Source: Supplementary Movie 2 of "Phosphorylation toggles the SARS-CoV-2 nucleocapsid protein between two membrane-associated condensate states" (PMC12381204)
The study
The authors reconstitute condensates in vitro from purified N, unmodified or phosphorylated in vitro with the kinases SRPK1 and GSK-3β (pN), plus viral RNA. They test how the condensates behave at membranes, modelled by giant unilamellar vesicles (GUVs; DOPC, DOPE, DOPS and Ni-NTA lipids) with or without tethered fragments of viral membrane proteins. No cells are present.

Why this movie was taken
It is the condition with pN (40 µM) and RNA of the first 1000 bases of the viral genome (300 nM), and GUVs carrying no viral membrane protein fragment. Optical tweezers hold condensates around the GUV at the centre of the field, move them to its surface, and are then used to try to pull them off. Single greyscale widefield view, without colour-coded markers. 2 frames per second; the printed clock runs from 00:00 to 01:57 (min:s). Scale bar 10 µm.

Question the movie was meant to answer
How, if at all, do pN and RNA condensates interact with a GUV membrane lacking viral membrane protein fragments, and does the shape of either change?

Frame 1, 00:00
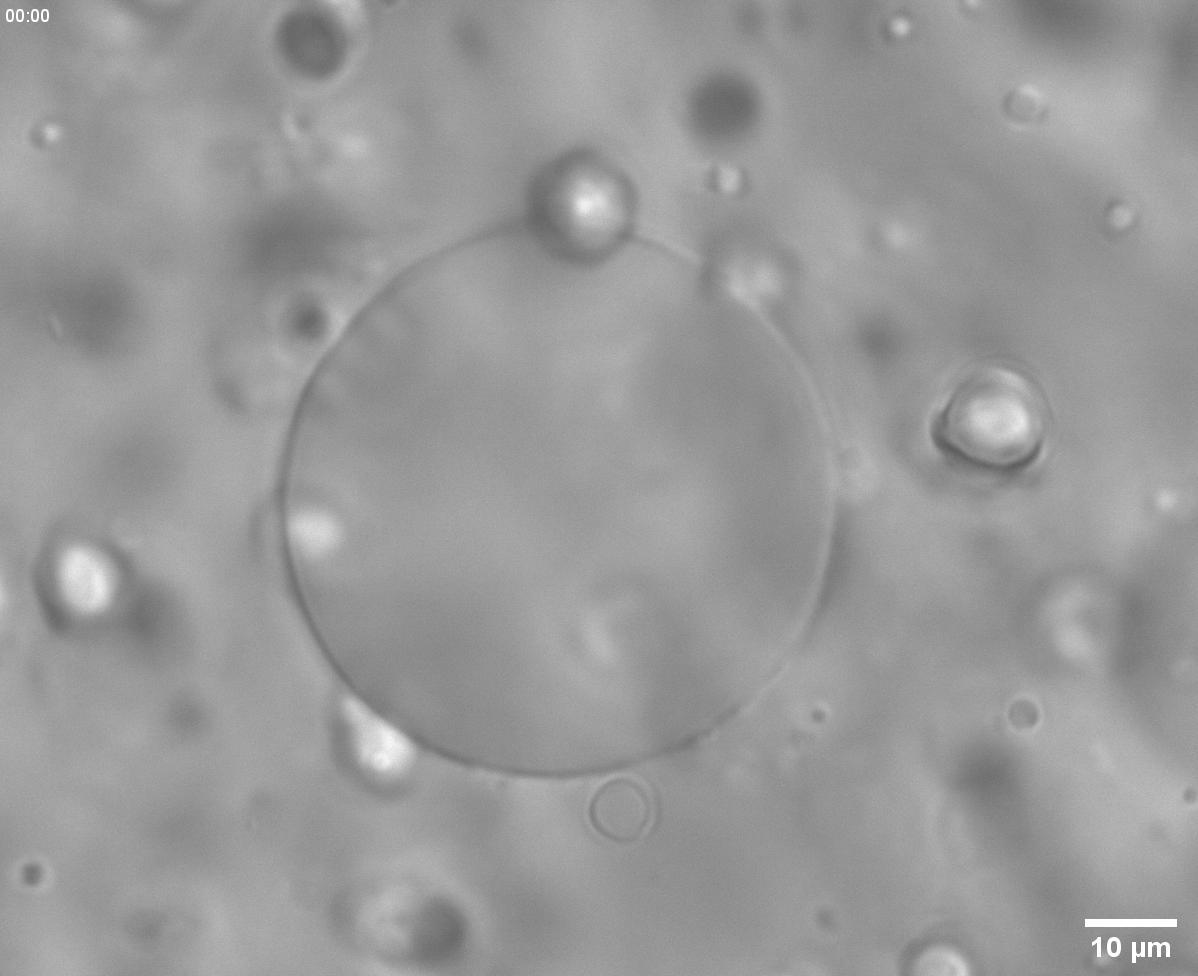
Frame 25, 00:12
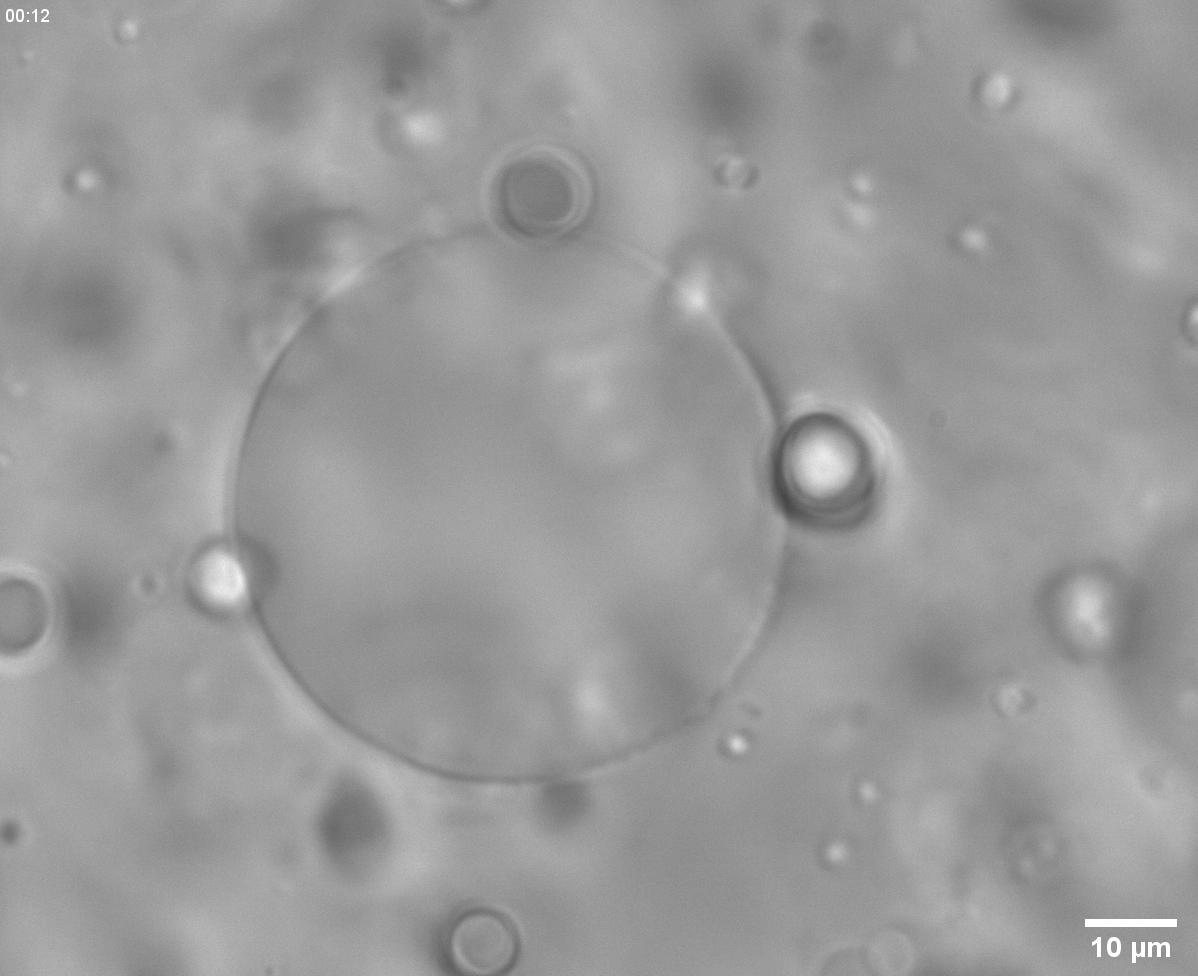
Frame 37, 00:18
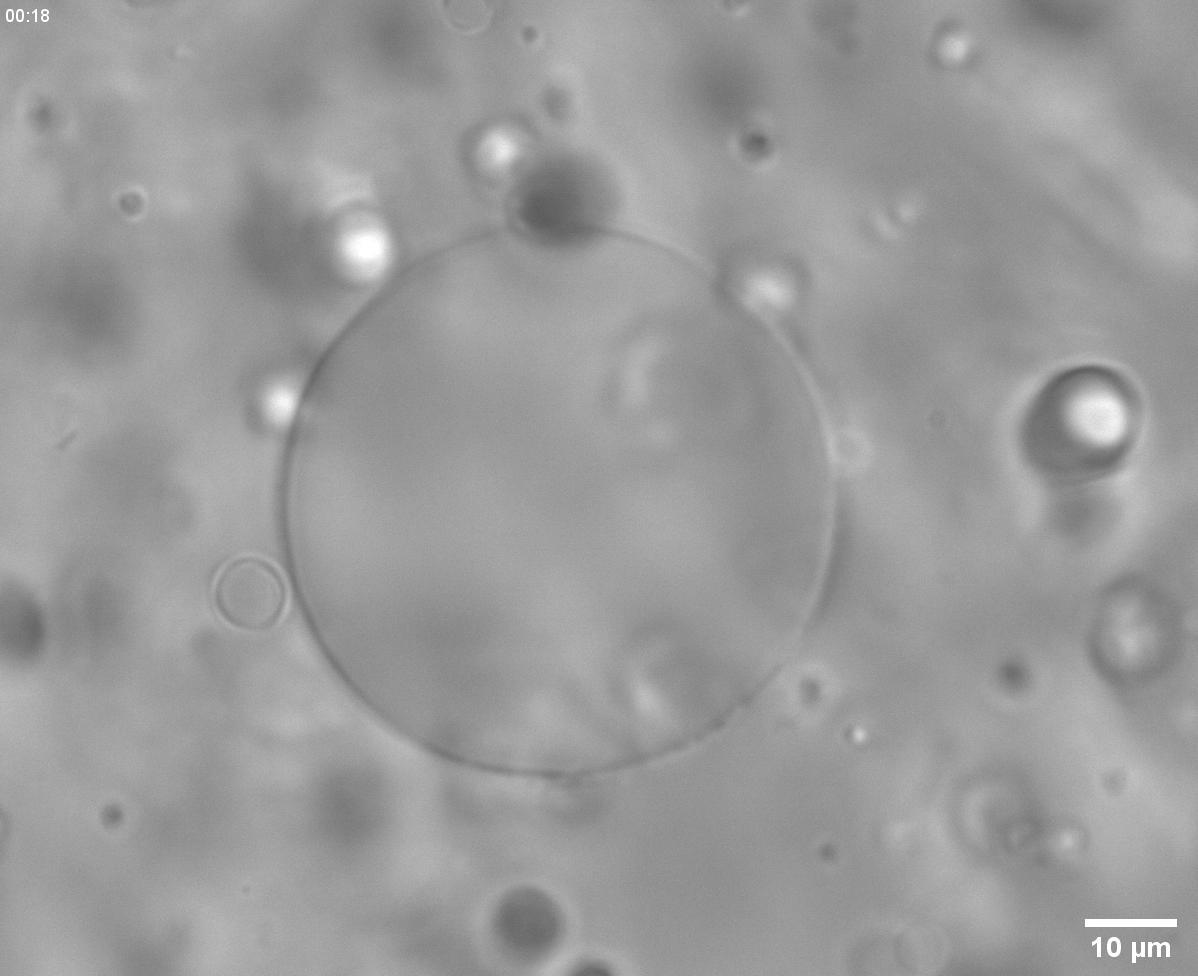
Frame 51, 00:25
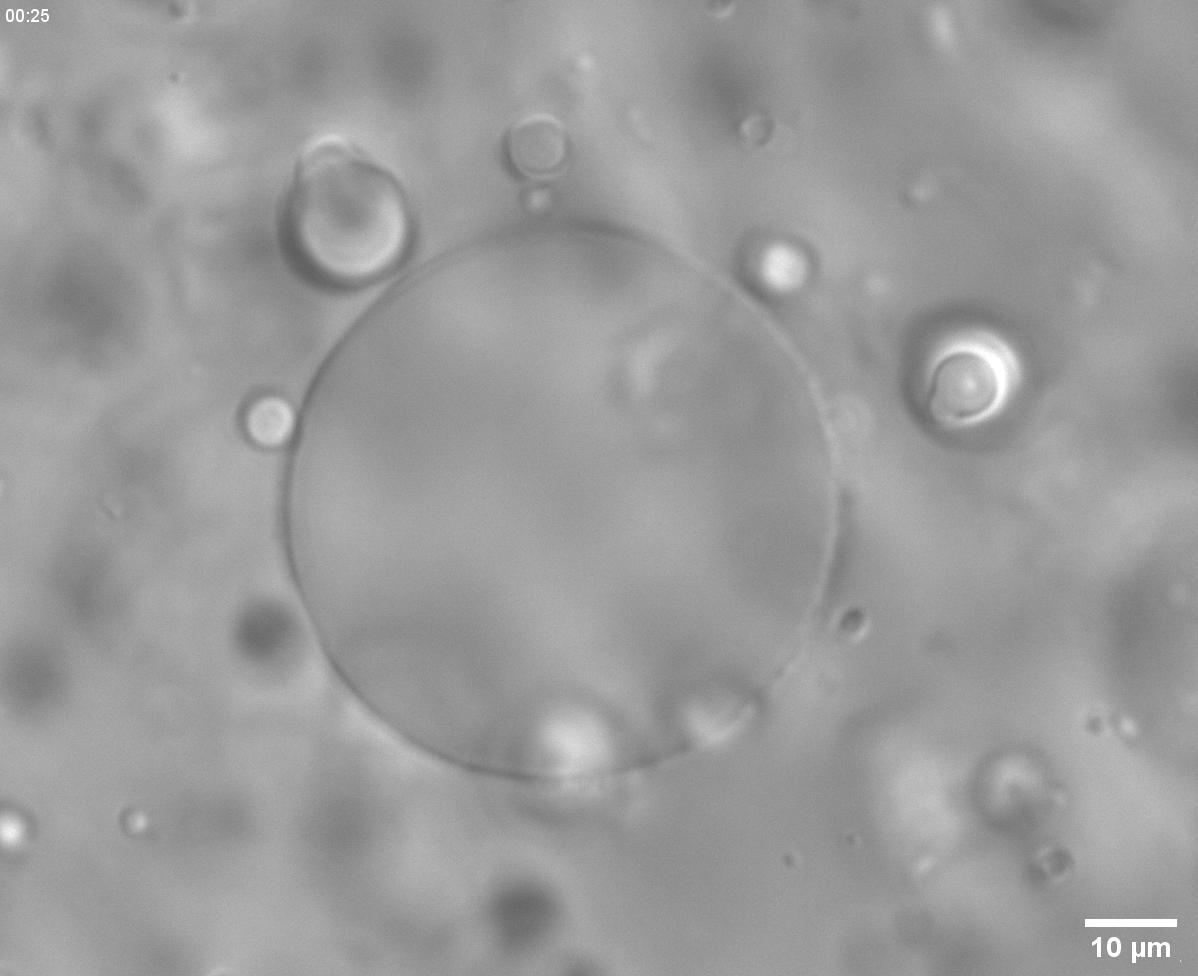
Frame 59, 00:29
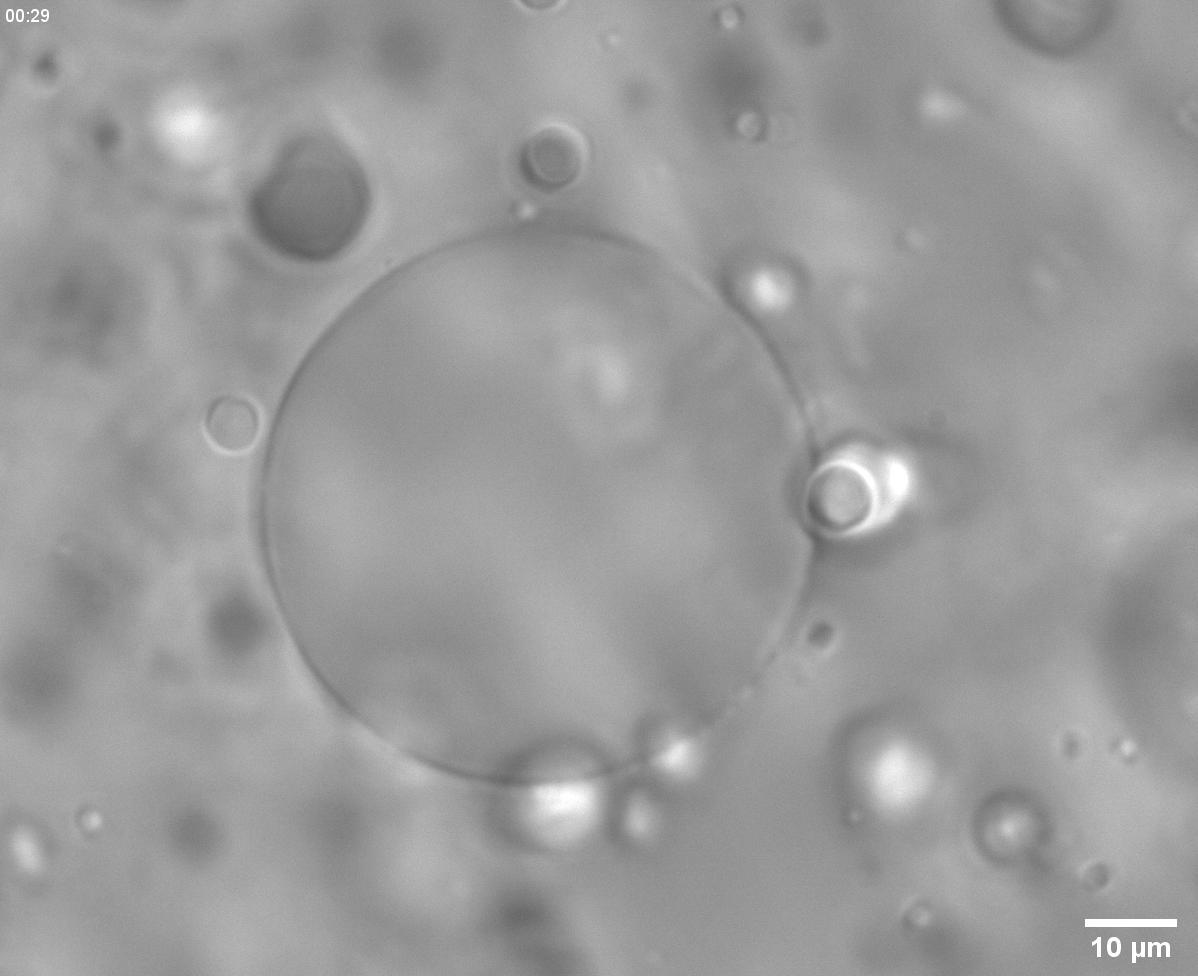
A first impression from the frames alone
The vesicle returns toward a preferred position, as if weakly anchored, and that position shifts after the hardest pulls. Seen: for about the first 45 s the GUV comes back to nearly the same place (within roughly 1 µm on the contact sheets) whenever the trapped droplet is away, despite repeated shifts of 2-6 µm. With no trapped droplet nearby it also drifts back about 4 µm at 01:10-01:14, and about 4-6 µm after the last release near 01:36, while a settled dark condensate beside it barely moves. After the strong pulls of 00:50-01:09 it no longer returns to the first position, and ends about 5 µm toward the pull side. Established: a free, overdamped body has no reason to return when the load ends. Inference: a weak anchor, such as adhesion to the chamber floor or a hidden membrane tether to it, acts as a spring and then slips. The notes treat the vesicle as a freely sliding body. An anchor would change the reading, because the stretches would then be set by the condensate or flow pulling against it. Slow background flow or a tilted floor could also cause the return.

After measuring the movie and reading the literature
Pushed and pulled vesicle creeps back toward rest
In two movies, a membrane vesicle moved by laser-held protein droplets drifts back part or all of the way after the droplet has gone, but what brings it back is not seen, and in the main movie its resting place moves about 4 µm over two minutes.

The question is whether the vesicle slides freely when droplets push and pull it, or is held. The cause could not be tested: there is no view of the floor contact and no record of which laser traps were on.

The described motion is real. I fitted the vesicle rim in every frame. After 5 of 5 early pushes the vesicle came back to within about 1.3 µm of its first resting place. Settled bodies moved half a micrometre or less, so the stage was not moving.

These early returns are weak evidence for an anchor. A droplet withdrawing along its path drags a free vesicle back, especially if it sticks a little, and in 5 of 5 cases most of the return happens during that withdrawal. After the push at frame 26 only about 0.5 of 6.6 µm remained once the droplet had parked. Suspended neighbours were carried in and out as well.

Later returns are harder to explain that way. In 3 of 3 windows with no droplet near, the vesicle crept back: about 6 µm after the pull at 01:07, partly shape recovery; 5.6 µm in y from 01:35, though a new droplet approaches late in that window; and 1.9 µm at the end. Movie 1 is cleaner: after 3 of 3 withdrawals a smaller vesicle moved back the opposite way while the droplet was clear of it, by about 0.5-1.2 µm. Movie 3 shows partial returns, Movie 6 none.

So in these two vesicles some restoring influence is likely (about 0.65); a material anchor is one candidate (about 0.35). Several results count against a simple spring: fitted times range from about 0.3 to 7 s, x and y differ, the second Movie 1 fit is unconstrained, and y ends about 1 µm past its starting value and still rising. The resting place shifts gradually from about 00:41, before the hardest pulls, to an offset of about 4.2 µm, so one slip is not the right picture. A sucrose-filled vesicle settling into a hollow would behave similarly. Local flow contributes: some suspended condensates move as far as the vesicle.

I found no discussion of vesicle anchoring in the text searched, Figure 2 or the supplements searched; Supplementary Figure 10 was read by legend only. The nearest opened paper immobilised its vesicle on purpose.

The value is methodological: vesicle displacement and support should be known before 'no interaction' is read from a droplet coming away. The biology of N and pN is not changed. Interference reflection of the floor contact, and release from a pull with every trap off, would decide between anchor, gravity, flow and optical force.

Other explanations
1) Reversible drag plus droplet adhesion: in slow viscous flow a droplet that pushes in and withdraws on the same path carries the GUV back without a spring. FOR: 5 of 5 early returns overlap withdrawal; neighbours reverse too; the GUV is pulled outward at 01:07. AGAINST as a full account: 3 of 3 later windows and 3 of 3 Movie 1 withdrawals. Main cause of early returns 0.65; not of later ones.
2) Gravity: sucrose-filled GUVs should sink and may roll back into a hollow between settled condensates. FOR: soft, shifting rest point, no bond needed. AGAINST: nothing seen either way. 0.25 for the later returns.
3) Bulk flow or convection. FOR: suspended condensates move along with the GUV, one far one fully. AGAINST: mixed directions at rest, smaller far motion at 192-200, near bodies still in Movie 1 (several of these are held or settled, so they are a weak flow test). 0.25.
4) Optical force from other traps or an empty trap; trap positions are not given. 0.1.
5) Stage drift, splices or fit error: rejected, settled bodies stay put. <0.03.
Rivals 2-4 and an anchor can act together, so these figures are not exclusive.

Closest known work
Nearest opened: PMC9813155 (in part): an optically trapped bead is pressed on a GUV that is deliberately immobilised by 20 µm silica beads on the coverslip. Same: trapped particle against a GUV. Different: holding is designed there, and unplanned and soft here. What is left as new: only the measured incidental return and shifting rest point in a condensate assay.
PMC12381204 (source, opened): same movies; classes interaction by whether the droplet comes away; no GUV tracking found.
PMC6137044, PMC4853705 (abstracts only): chemical or agarose immobilisation of vesicles for imaging.
PMC10744658 (abstract only): trapped bead with a micropipette-held GUV.
Three searches gave no paper describing this return in such an assay; that is a small search.

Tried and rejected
Blob linking of tracers mislinked, replaced by template matching, still noisy; an earlier attempt ran out of memory. A single spring constant was rejected: fitted times differ more than tenfold. Whole-field drift and stage motion rejected. The 5 early returns were rejected as proof of an anchor because they overlap droplet withdrawal. Automatic droplet tracking is approximate and sometimes locks onto other bodies (main frames 71-76; Movie 1 frame 17, where the image shows contact but the tracker gives a 5 µm gap).

